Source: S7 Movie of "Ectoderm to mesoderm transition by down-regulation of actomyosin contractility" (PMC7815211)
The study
The authors compare ectoderm and mesoderm from early Xenopus gastrulas, as single cells, small groups and tissue explants. They test how Rho/Rock signalling and two regulators of RhoA, Rnd1 and Shirin, affect cell shape, adhesion, movement and tissue mechanics.

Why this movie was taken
It is the untreated, wild-type ectoderm condition in a series of explant movies; others show treated or manipulated ectoderm, and mesoderm. A piece of the inner layer of the ectodermal animal cap, about 200 to 300 µm wide, was left to heal and round up for about 45 min, then placed on fibronectin-coated glass. Single panel: bright field (grey; the explant looks dark) merged with blue fluorescence of Hoechst-labelled nuclei. 10x objective, one frame every 2.5 min; the printed clock (read as h:min:s) runs from 00:00:00 to 02:52:30. The scale bar has no printed length; it is probably 100 µm, as in the related figure, but this is not stated for the movie.

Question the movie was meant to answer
How do the outline and area of the explant, and the arrangement of its nuclei, behave over about 3 h on fibronectin?

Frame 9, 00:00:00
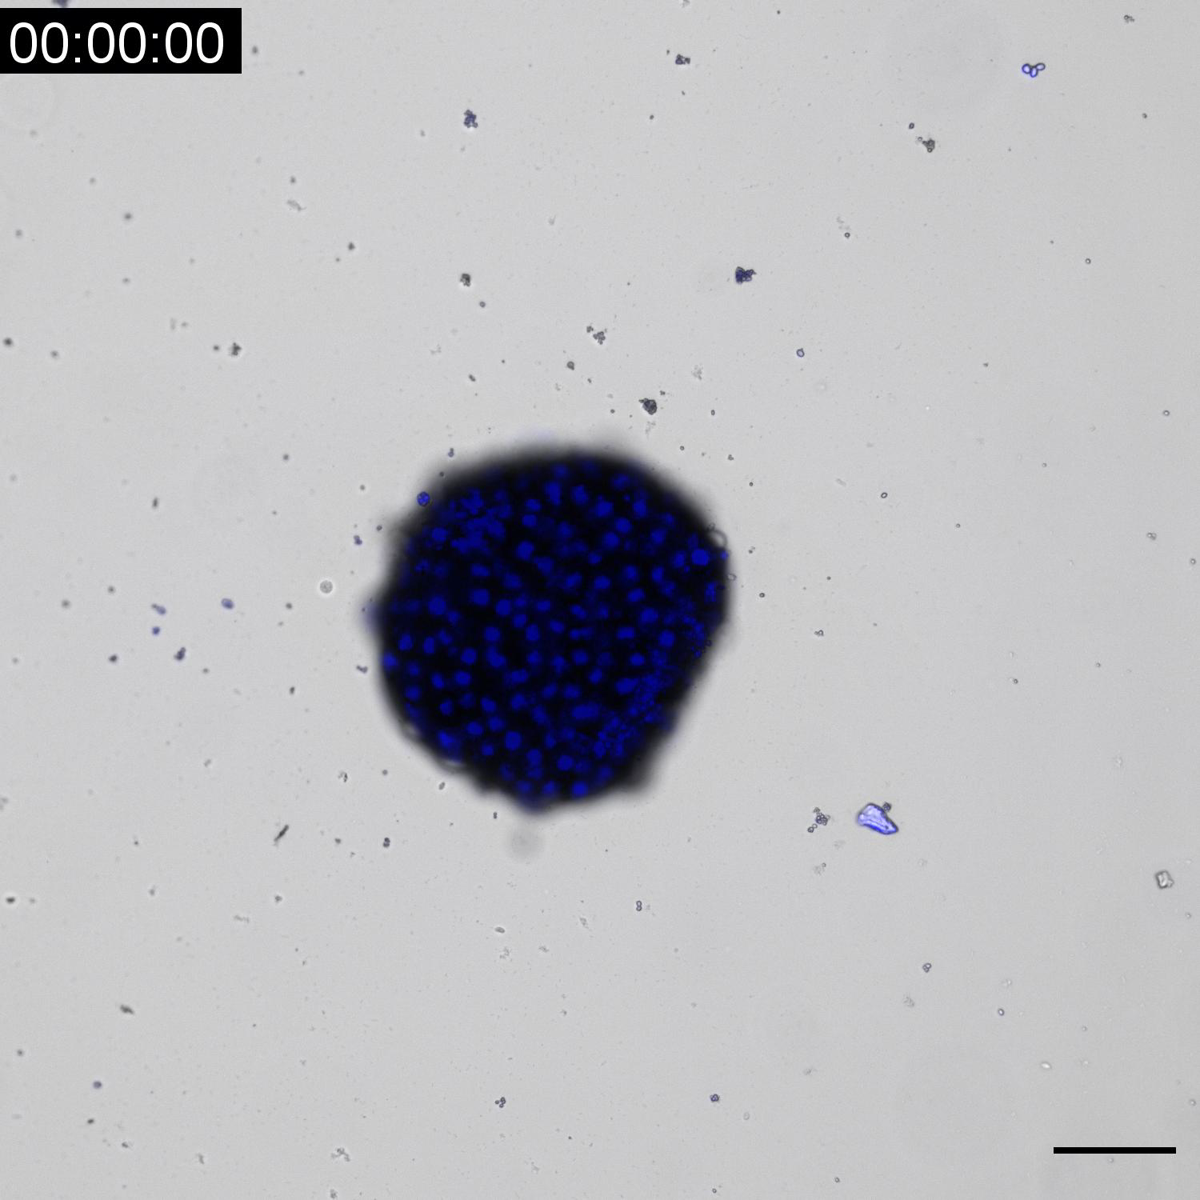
This is a piece of the inner layer of gastrula ectoderm, the tissue that lines the blastocoel roof in the embryo. Its large, yolk-filled cells are held together mainly by C-cadherin, while each cell's actomyosin cortex, under Rho/Rock control, pulls against that adhesion. The balance sets tissue surface tension, which makes a free explant round up like a liquid drop. Fibronectin offers a competing attachment through integrins, so the outline over the next 3 h tests whether the ectoderm stays cohesive and compact or spreads. In other work, uninduced ectoderm binds fibronectin but migrates on it poorly, unlike mesoderm.

At the start the explant is a compact, roughly rounded mass, nearly 300 µm across if the bar is 100 µm, consistent with healing and rounding before plating. It is thick and opaque, probably from depth and yolk, and its margin is out of focus, as expected of a curved mass. The rim is slightly angular with a few small bulges, but no cells fan out onto the substrate. Hoechst-labelled nuclei lie spaced apart throughout, some dimmer and probably deeper, suggesting several cell layers. Two patches of finer Hoechst specks near opposite margins may be fragmented nuclei or stained debris; one frame cannot distinguish these.

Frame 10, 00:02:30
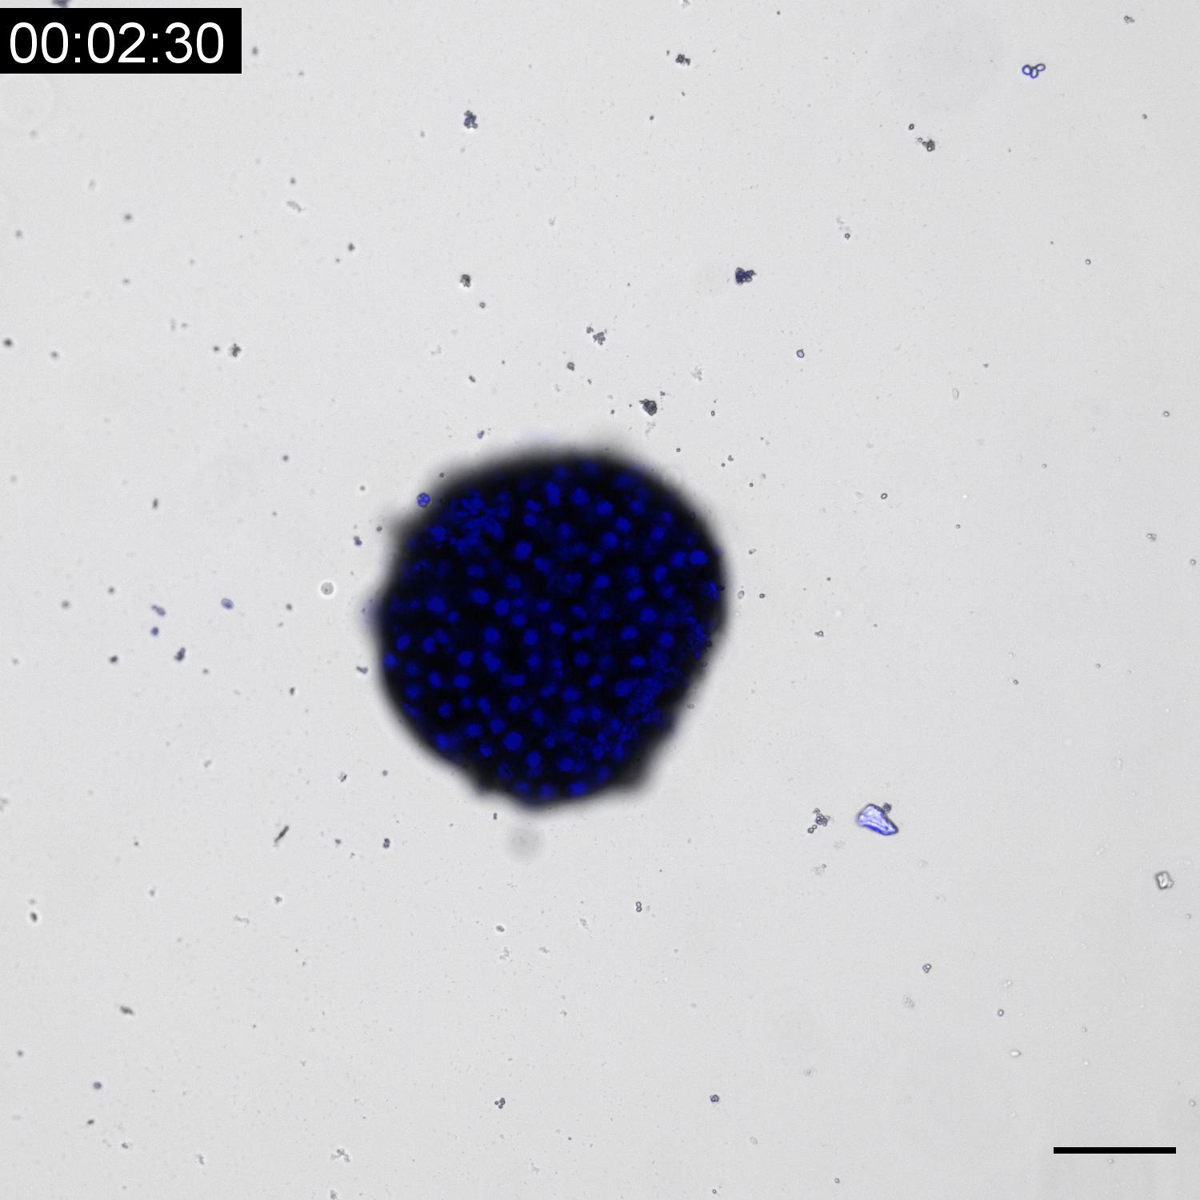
The ectoderm holds its compact shape over these 2.5 min: no cells spread onto the fibronectin, the projected area falls by only about 2%, and most Hoechst-labelled nuclei can be matched to almost the same neighbours. Cohesion and cortical tension therefore still set the outline. This is too early to judge adhesion to the substrate, since cells would need time to engage integrins and extend protrusions.

The small change is at the surface. Several clear, rounded bulges on the margin, at one shoulder and along the opposite lower flank, are no longer visible, leaving those stretches smoother. They may have been blebs, where membrane lifts off the cortex under pressure and is pulled back once actomyosin reassembles beneath it, typically within a minute or two in other cells. A slight change in focus or loose vesicles drifting away could look the same.

Both patches of fine Hoechst specks persist, but so short an interval cannot show which specks ride on the explant and which lie on the glass beside it.

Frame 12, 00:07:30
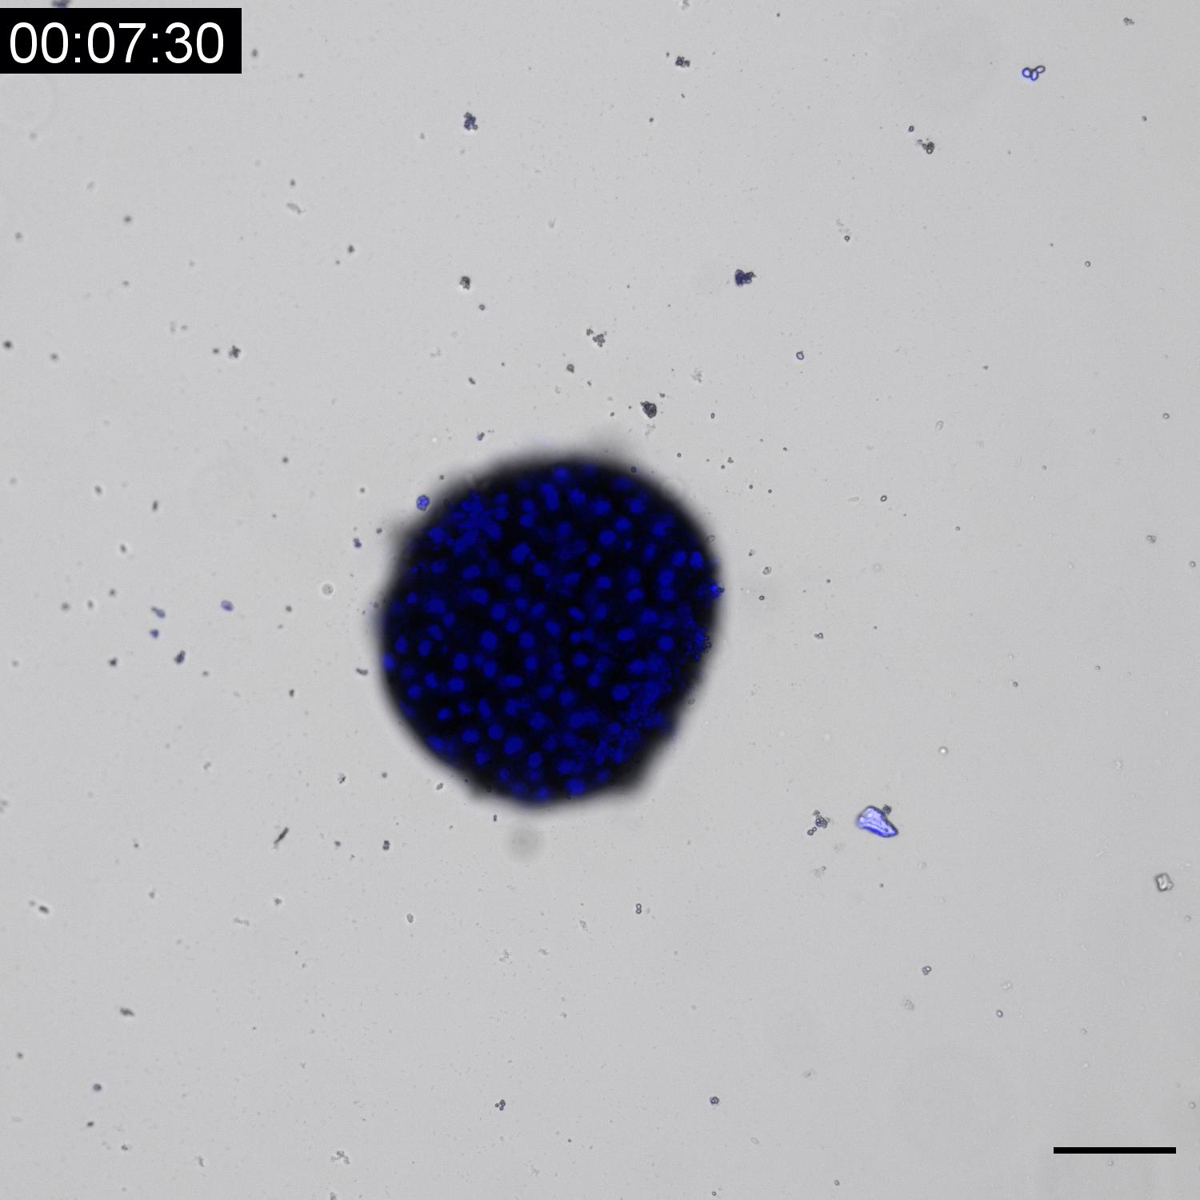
The ectoderm draws in and rounds up rather than spreading. Its projected area falls by about 4% and its width by about 3% (from 292 to 283 µm, if the bar is 100 µm), and the small notches and corners along the lower rim become shallower. The loss holds after allowing for the dimmer field, though the rim is out of focus. This fits cortical actomyosin tension at the free surface, backed by cadherin adhesion, minimising exposed area. No protrusions or outlying cells show that integrin binding to fibronectin is pulling the edge outward.

Most Hoechst-labelled nuclei keep their neighbours, so the rounding probably comes from small cell shape changes rather than extensive rearrangement. Unlike the outline, the sharply seen nuclei drift slightly outward, by about 1 µm nearer the rim. They probably lie close to the glass, where fixed particles are also sharp, so the base of the mass may be starting to flatten while its overhanging flanks draw in.

One cluster of Hoechst specks now stands out at the margin, as the tissue edge draws back beside it. That favours material on the outer surface, such as debris or a dying cell, over nuclei deep in the tissue.

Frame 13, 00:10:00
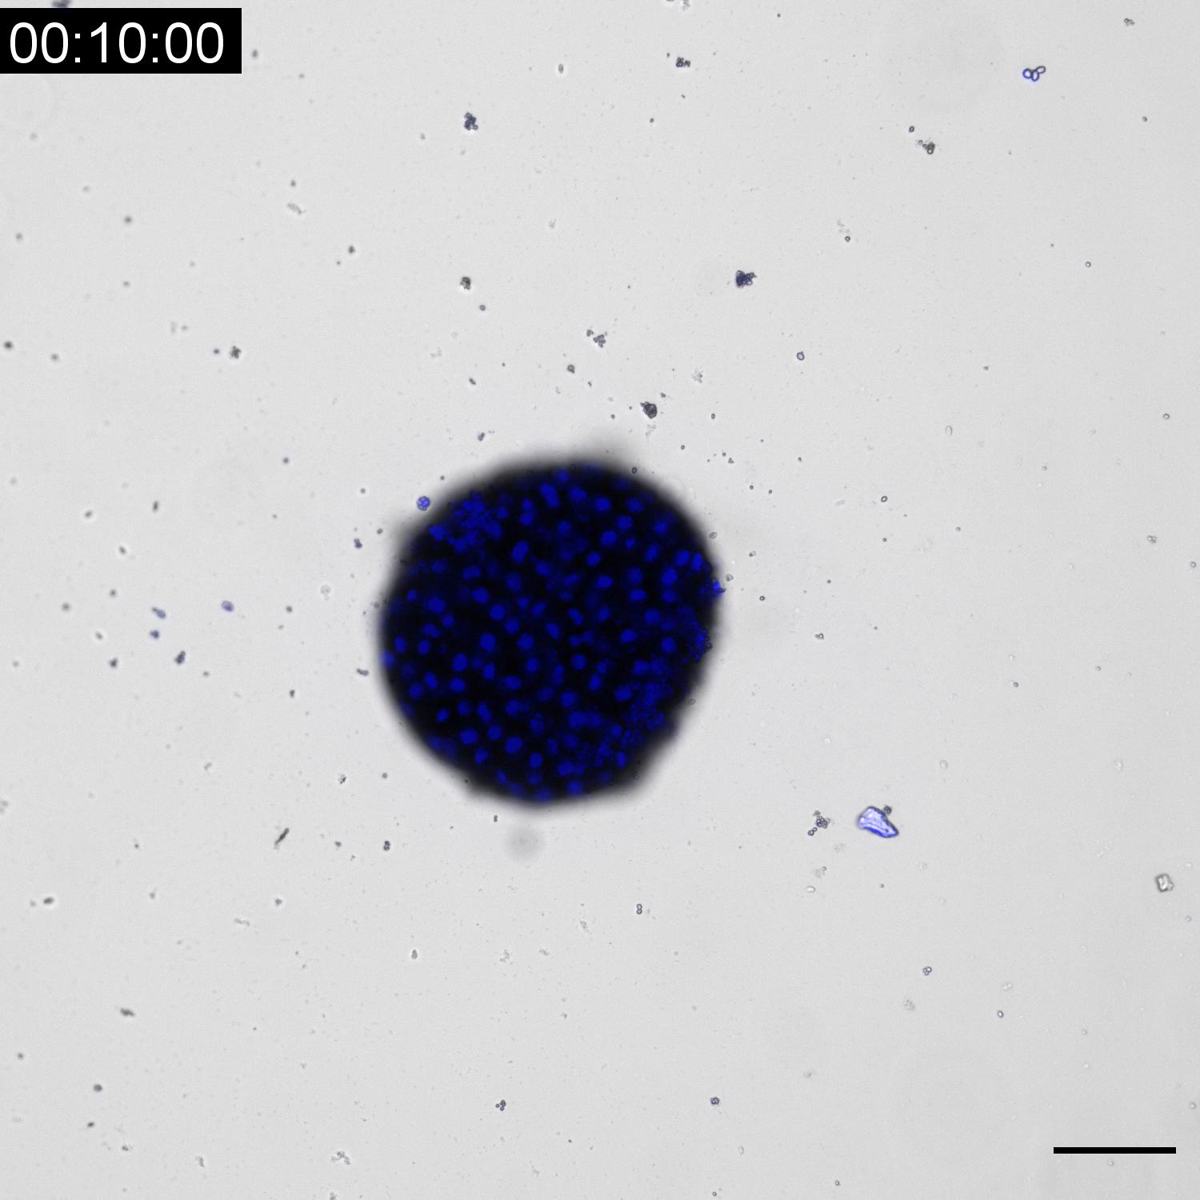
The ectoderm contracts slightly further at its outline, losing about 1% of its projected area over these 2.5 min, and no cells extend onto the fibronectin. The step is small and the rim blurred, but it holds after allowing for the brighter field and continues the earlier trend. Compaction is therefore slow, and cell-cell cohesion and cortical tension still appear to outweigh substrate attachment at the visible edge.

The blunt corners on the lower margin persist, so the explant has not relaxed to a full circle. Tissue behaves as a viscous material in which cells must deform or exchange contacts before the surface can smooth, and in other embryonic explants that commonly takes tens of minutes or more.

Most Hoechst-labelled nuclei move by less than their own diameter and keep recognisable neighbours. Their shifts are not random: about three quarters of the outer nuclei in focus again move outward, by just under 1 µm on average. This weak flow fits a base that is flattening beneath a contracting outline, although local shape changes and nuclei moving within their cells add scatter.

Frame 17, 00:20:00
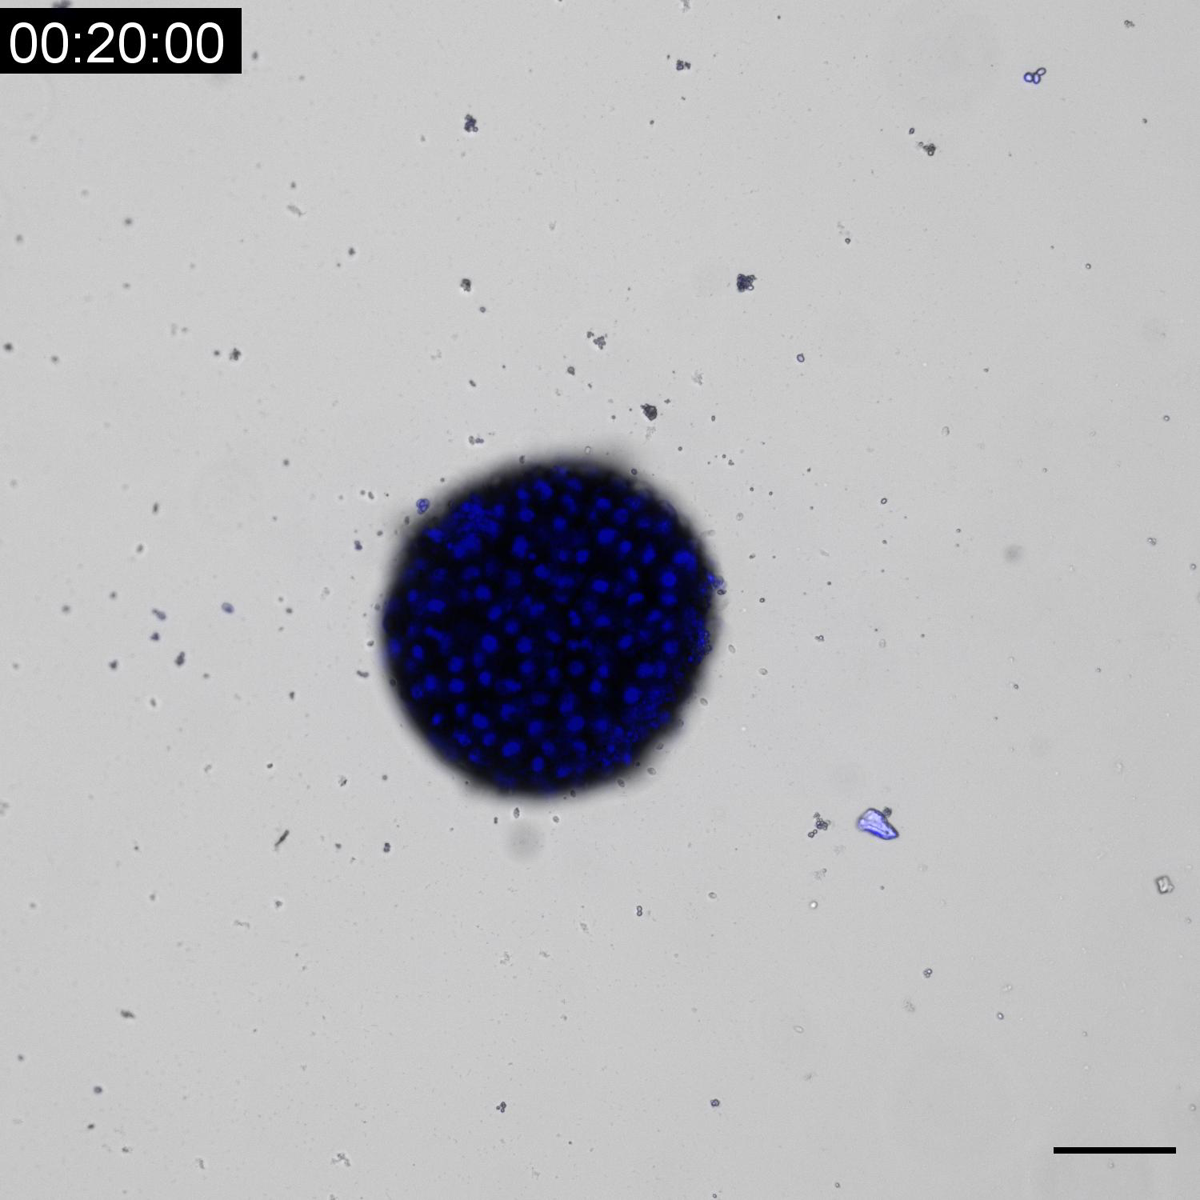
The ectoderm keeps compacting: its projected area falls by about 4% over these 10 min, with width and height shrinking together by 2 to 3% (if the bar is 100 µm). The blunt corners on the lower margin flatten until about 00:15:00, leaving an almost circular outline. The tissue is behaving like a viscous drop whose surface tension, probably from cortical actomyosin and cadherin adhesion, draws protruding cells back into the mass. Part of the retreat of the lower edge is a shift of the whole outline by about 4 µm at 00:20:00, so not all of it is contraction.

No cells advance onto the fibronectin at the visible margin. Most Hoechst-labelled nuclei keep recognisable neighbours, and about 70% of the outer ones drift outward by a micrometre or so, against the contracting outline. The layer seen in focus, probably near the glass, is therefore not simply being squeezed inward with the rim.

A few more small oval bodies appear around the explant, many of them changing place between frames. They may be yolk or fragments shed by surface cells, material settling from the medium, or small contaminants; none resembles an emigrating cell.

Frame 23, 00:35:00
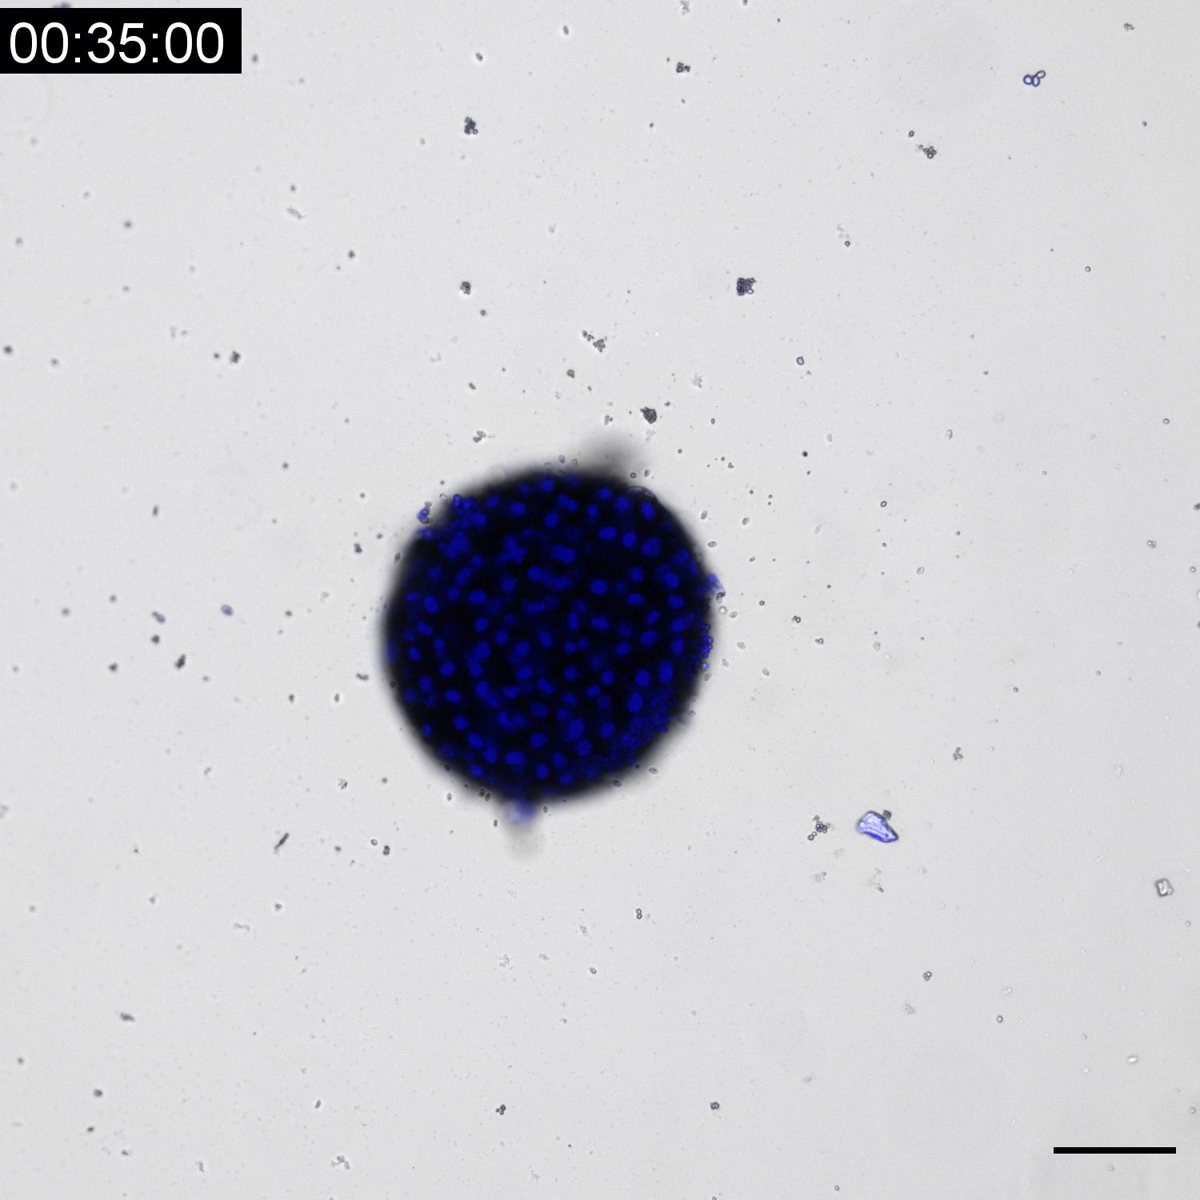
The ectoderm keeps a compact outline while its in-focus cells move outward beneath it. The projected area falls by only about 1% over these 15 min, yet nearly all the outer Hoechst-labelled nuclei travel away from the centre, by about 5 µm (if the bar is 100 µm), with little rotation. Particles on the glass are sharp in the same frames, so these nuclei probably lie near the base, which would be flattening onto the fibronectin beneath overhanging flanks. Cohesion and cortical tension still keep the visible margin from spreading.

The surface also becomes locally active. At the lower margin, a bulge about 20 µm across emerges after about 27 min and enlarges. It carries a diffuse Hoechst signal, so it probably contains a nucleus or DNA from a dying cell being squeezed out. A second, greyer lump grows gradually on the upper margin. Both are blurred, probably above the focal plane, so they look more like extrusion or loosening of surface cells than crawling. Loose material sticking to the explant remains possible. Clear, rounded arcs at the upper shoulder farther from the lower bulge, at 00:30:00 and 00:35:00, are probably blebs.

